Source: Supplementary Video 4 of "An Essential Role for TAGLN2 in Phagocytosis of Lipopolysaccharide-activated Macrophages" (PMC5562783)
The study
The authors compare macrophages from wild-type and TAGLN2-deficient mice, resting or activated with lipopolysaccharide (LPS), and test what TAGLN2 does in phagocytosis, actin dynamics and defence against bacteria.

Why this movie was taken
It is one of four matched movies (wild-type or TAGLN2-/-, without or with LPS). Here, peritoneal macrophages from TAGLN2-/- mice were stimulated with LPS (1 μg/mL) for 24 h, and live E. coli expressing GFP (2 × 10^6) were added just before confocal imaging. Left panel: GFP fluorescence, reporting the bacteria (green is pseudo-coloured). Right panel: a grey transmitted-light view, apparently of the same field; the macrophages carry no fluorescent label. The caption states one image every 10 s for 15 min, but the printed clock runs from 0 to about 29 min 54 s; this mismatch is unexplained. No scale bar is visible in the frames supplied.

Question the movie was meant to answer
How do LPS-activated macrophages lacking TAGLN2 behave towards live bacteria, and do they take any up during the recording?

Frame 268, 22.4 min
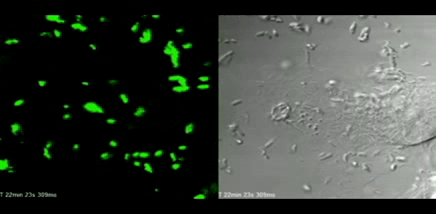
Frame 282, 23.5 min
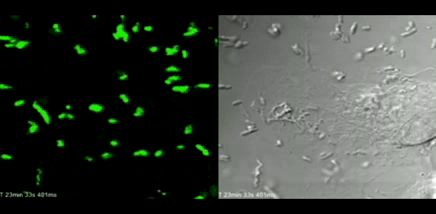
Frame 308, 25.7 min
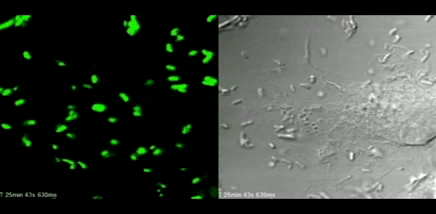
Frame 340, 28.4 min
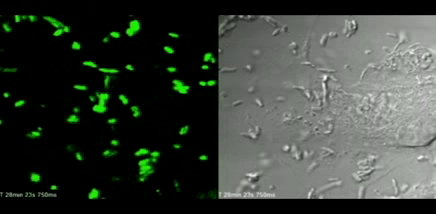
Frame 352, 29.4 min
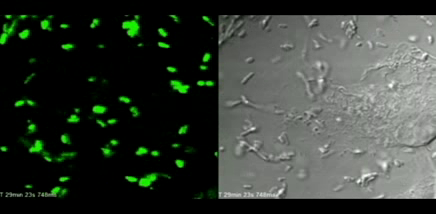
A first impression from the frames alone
The ring, collapse and compaction sequence repeats at the same tip. Seen: a distinct ring forms by 22.2-22.4 min with small GFP bodies inside it and crumples by 23.5 min. By 24.7 min it has flattened while the bodies draw together, and they stay as a compact mass from about 27 min to the end. Inference: the same order of events twice at one site, about 17-20 min apart, suggests a reusable capture zone rather than a chance clump. The ring is much wider than its cargo, so a macropinosome-like ruffle that sweeps bacteria together is as plausible as a fitted phagocytic cup.

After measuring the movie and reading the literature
Second membrane ring at edge, incomplete bacterial gathering
In one cell, a second ring-shaped membrane fold rises and collapses around a few bacteria near where one did earlier, but only one of four bacteria-holding folds was followed by clear tightening, so it looks like ordinary macrophage ruffling rather than a reusable trap.

The claimed reusable capture zone is not supported, and the test it most needs, internalisation, cannot be run: the movie has no depth, membrane or fluid marker. All counts come from one TAGLN2-/- LPS-treated cell.

A second ring really forms at the margin. Between frames 250 and 262 a fold closes into a loop about 20 px wide; it stays distinct to about 277, crumples, and is flat by about 300. Local DIC texture rises from about 10 to 23.5 and returns to 10. With repeated and blended frames removed, 180 real images remain, with no measurable drift.

The bacterial half is weaker. One bacterium was there about six minutes before the ring. Others arrived as it formed, another near frame 290, and two already touched inside the intact ring. Spread rose from 5.0 to 6.0 px during collapse, then fell to 4.4-4.9, only 3-17% below the open-ring values; a second version of the measure rose slightly from frame 270 to 312. One body stayed about 9-10 px away. Event 1 was cleaner: two adjoining rods went from 6.7 to 4.7 px and became a stable oval.

By eye the lamella made five rings, four with bacteria. Clear tightening followed 1 of 4, partial tightening 1 of 4, none 2 of 4. At one lower ring a clump loosened and neighbours stayed 11-15 px apart; another clump split and rejoined, without my having checked for a fold. Two rings 16 px apart is about what chance gives (rough arithmetic), and the first oval had moved inward about 18 px. My two compaction baselines were not decisive.

The wild-type LPS cell also throws loops around bacteria and, by eye, gathers them. No such ring was noticed in the two unstimulated movies, on sparse sampling: 1 of 3 movies. No genotype conclusion follows.

Best explanation (inferred, about 70%): LPS-associated ruffling, as open macropinocytic or loose phagocytic cups, over bacteria already on the lamella. Against it, the paper says LPS lowers macropinocytosis. The paper shows ruffle capture by SEM, and its Fig. 2d still appears to include the first oval, but it does not describe ring timing or repetition in the passages read. The nearest opened paper, PMC8355319, has ruffle patches and collapsing cups without bacteria; PMC7948798 has ruffle capture of red cells. What is left as new is one illustrative example.

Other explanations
(a) Reusable capture zone (claimed): about 5%. FOR: 2 of 5 rings centred about 16 px apart, about 20 min apart. AGAINST: the first oval moved inward from x=73 to 91 between frames 72 and 265, so the sites match in the image, not relative to that cargo. Rings at (130,168) and (145,155) are about as close (20 px). Five rings on about 100 x 100 px would give about 0.8 pairs within 16 px by chance (rough arithmetic, assumed area).
(b) Ring collapse causes compaction: about 25% for event 1, 10% for event 2. AGAINST: 2 of 4 cargo rings were not followed by tightening. At the lower ring, a 56 px clump loosened to separate bodies by frame 202, and two neighbours (one perhaps at the ring's edge) stayed 11-15 px apart to frame 340. Also a clump at about (139,157) split into two by 260 and was one again by 280; I did not check for a fold there then, so ring-free gathering is possible. In a rough control 32% of 113 windows fell by at least 20% in Rg (median -9%), but it can lose members, overlaps and includes event 1. A stricter pair test (43 pairs, median -0.3 px, 5-95% -3.7 to +3.8, no merges) did not retain the event-2 bodies and cannot score mergers.
(c) Real phagocytosis of several bacteria into one vacuole: about 50% for event 1, 25% for event 2; compatible with the best explanation; untested.
(d) Bacteria swim in or aggregate by themselves: about 15%; free clumps grow late at left and bottom, and cargo number rises during ring 2.
(e) Codec artefact: under 3%.

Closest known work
Nearest opened: PMC8355319 (passages): LPS for 24 h gives regional ruffle patches and macropinosomes; with PI3K inhibited, spherical cups collapse back. Same: ruffles and cups form and can collapse in macrophages. Differs: no bacteria, no repeat-site test. Left as new: only one example of several live E. coli inside such a ring in one TAGLN2-/- cell.
PMC7948798 (opened, passages): peritoneal macrophage ruffles roll over red cells or retract; discusses Patel and Harrison's model in which ruffles capture particles and collapse beside them. Differs: opsonised red cells.
PMC3791455 (opened, passages): live DIC of macrophages lifting surface-bound E. coli, with local ruffling, then a cup. Differs: lift-off of individual bacteria, no recurring ring.
PMC5481797 (abstract only): circular dorsal ruffles as actin fronts that collapse and close.
PMC12702681 (abstract only): LPS induces ruffles and macropinocytic cups.

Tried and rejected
Codec/duplicate-frame artefact (excluded using 180 real frames). Stage drift (none by registration). Simple 'bodies draw together' (Rg rises first, cargo number changes, one body stays apart; one version of the measure shows no fall from 270 to 312). Rg control (contaminated) and pair-distance control (did not retain the event-2 bodies): neither gives a usable P value. Counting the ring as uptake: no depth or fluid information. Searches for repeated uptake at one site: no direct match in titles and abstracts, which does not prove absence. No calls remained for further tests after the check request.

